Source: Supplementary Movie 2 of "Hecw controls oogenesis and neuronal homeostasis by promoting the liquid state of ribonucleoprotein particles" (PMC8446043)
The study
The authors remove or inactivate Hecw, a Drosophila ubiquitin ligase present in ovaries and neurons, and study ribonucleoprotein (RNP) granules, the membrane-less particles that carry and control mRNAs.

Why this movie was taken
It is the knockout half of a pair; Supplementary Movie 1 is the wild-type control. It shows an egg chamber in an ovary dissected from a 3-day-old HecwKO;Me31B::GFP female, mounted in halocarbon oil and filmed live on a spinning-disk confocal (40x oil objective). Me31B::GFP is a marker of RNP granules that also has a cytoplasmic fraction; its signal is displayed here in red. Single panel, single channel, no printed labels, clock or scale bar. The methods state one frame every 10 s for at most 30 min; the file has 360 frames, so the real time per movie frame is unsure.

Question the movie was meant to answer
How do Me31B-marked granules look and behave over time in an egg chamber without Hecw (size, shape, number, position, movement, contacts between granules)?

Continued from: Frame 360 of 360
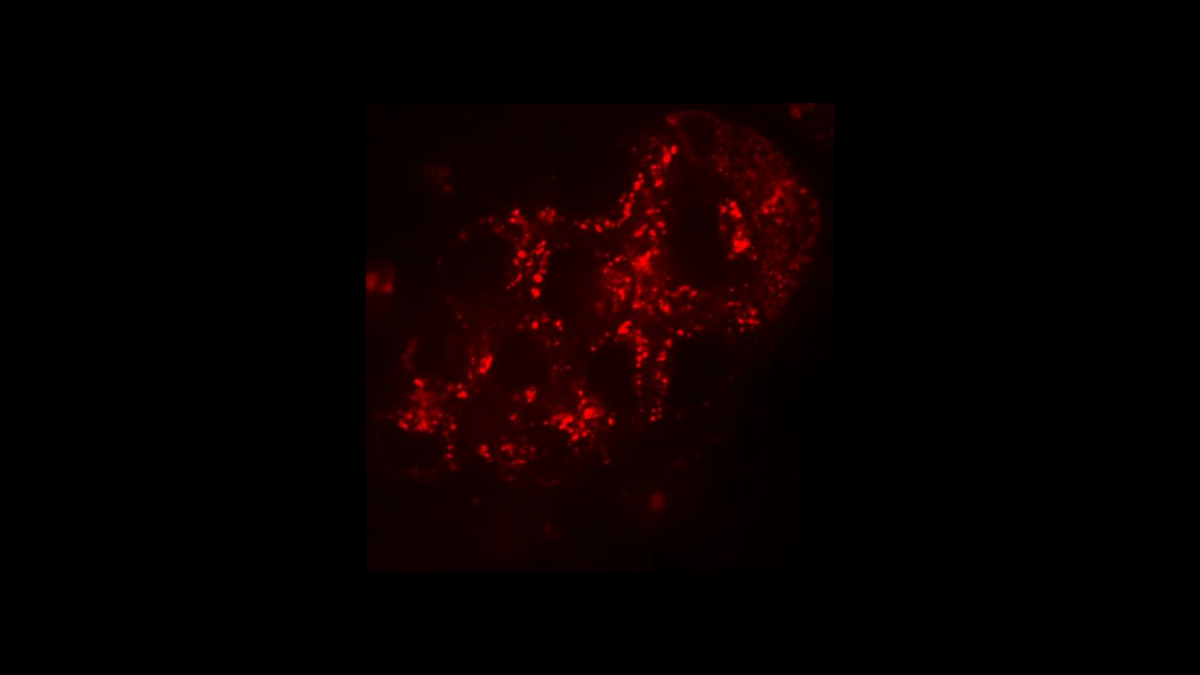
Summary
Nurse cells package maternal mRNAs with Me31B into RNP granules and supply the oocyte through ring canals. Granule size and position reflect adhesion, exchange with cytoplasm, and transport or flow; in other work, cortical dynein drives microtubules and bulk cytoplasm within nurse cells (PMC8896832). Real timing is unsure, so I give frames. At frame 1, many small granules fill the nurse-cell cytoplasm. By frame 100 they crowd into patches with sparser cytoplasm between. Frames 125–254 show clusters packing, loosening, stretching into rods and gathering beside nuclei. Through frames 272–360 this continues, although a few clumps last for much of the movie.

Beneath the reversible local contacts runs a net coarsening: by frame 360 the nurse cells hold about a third fewer resolvable granules, and the average body is about 40% larger in area, with most of the change done by about frame 270. Several nurse-cell regions change alike while granule contrast nearly doubles, so blur alone is a poor explanation, though tilt removes one flank's signal. From about frame 125 the oocyte's coarse puncta lie beside its presumed nucleus, while the opposite corner keeps only a fine mesh. No granule was seen entering the oocyte.

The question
Largely answered for this chamber. Without Hecw, Me31B granules range from small puncta to large, lobed or elongated assemblies, mostly around nurse-cell nuclei. They jostle and regroup locally, touching and often separating (frames 125, 159, 272); some clumps persist without rounding up (frames 70–125, 288–303), and the population shifts to fewer, larger bodies. This fits sticky, slowly relaxing granules, but true fusion is unresolved. Not rounding up does not prove a gel: Me31B bodies in mature oocytes take about 30 minutes to relax (PMC8555633).

In the wild-type chamber of Movie 1, granules also brighten over 224 frames, so some brightening is not specific to Hecw loss; mounting stress could contribute. There, however, the number of resolvable granules does not fall and they look mostly small, round and separate. The loss of small granules into larger, irregular assemblies is therefore the likelier effect of Hecw loss, but one chamber per genotype, imaged at different contrast, cannot establish it.

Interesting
1. The oocyte's Me31B forms oblique streaks near the posterior cortex, absent at frame 100, present around 202–229, clear at 288 and largely gone by 360. Flow or transient cytoskeletal order could align granules; motion during exposure could mimic it. Confidence: moderate that streaks recur, low for cause. Test: faster imaging with microtubule and actin markers, plus colchicine.

2. Me31B along the oocyte's anterior margin, beside its presumed nucleus, falls gradually by about 35% between frames 1 and 341, while the neighbouring oocyte cytoplasm does not dim. Uniform bleaching therefore fits poorly; release of anchored RNPs or tilt could explain it. Confidence: high for dimming, low for release. Test: z-stacks with a membrane marker and labelled *gurken* or *bicoid* mRNA.

3. Nurse-cell granules line up beside dark gaps; at frame 360 two columns flank the cytoplasm between the posterior and lateral nuclei. Cell borders or cytoskeletal tracks may guide them. Confidence: moderate for alignment, low for mechanism. Test: membrane and microtubule co-imaging, comparing both genotypes.

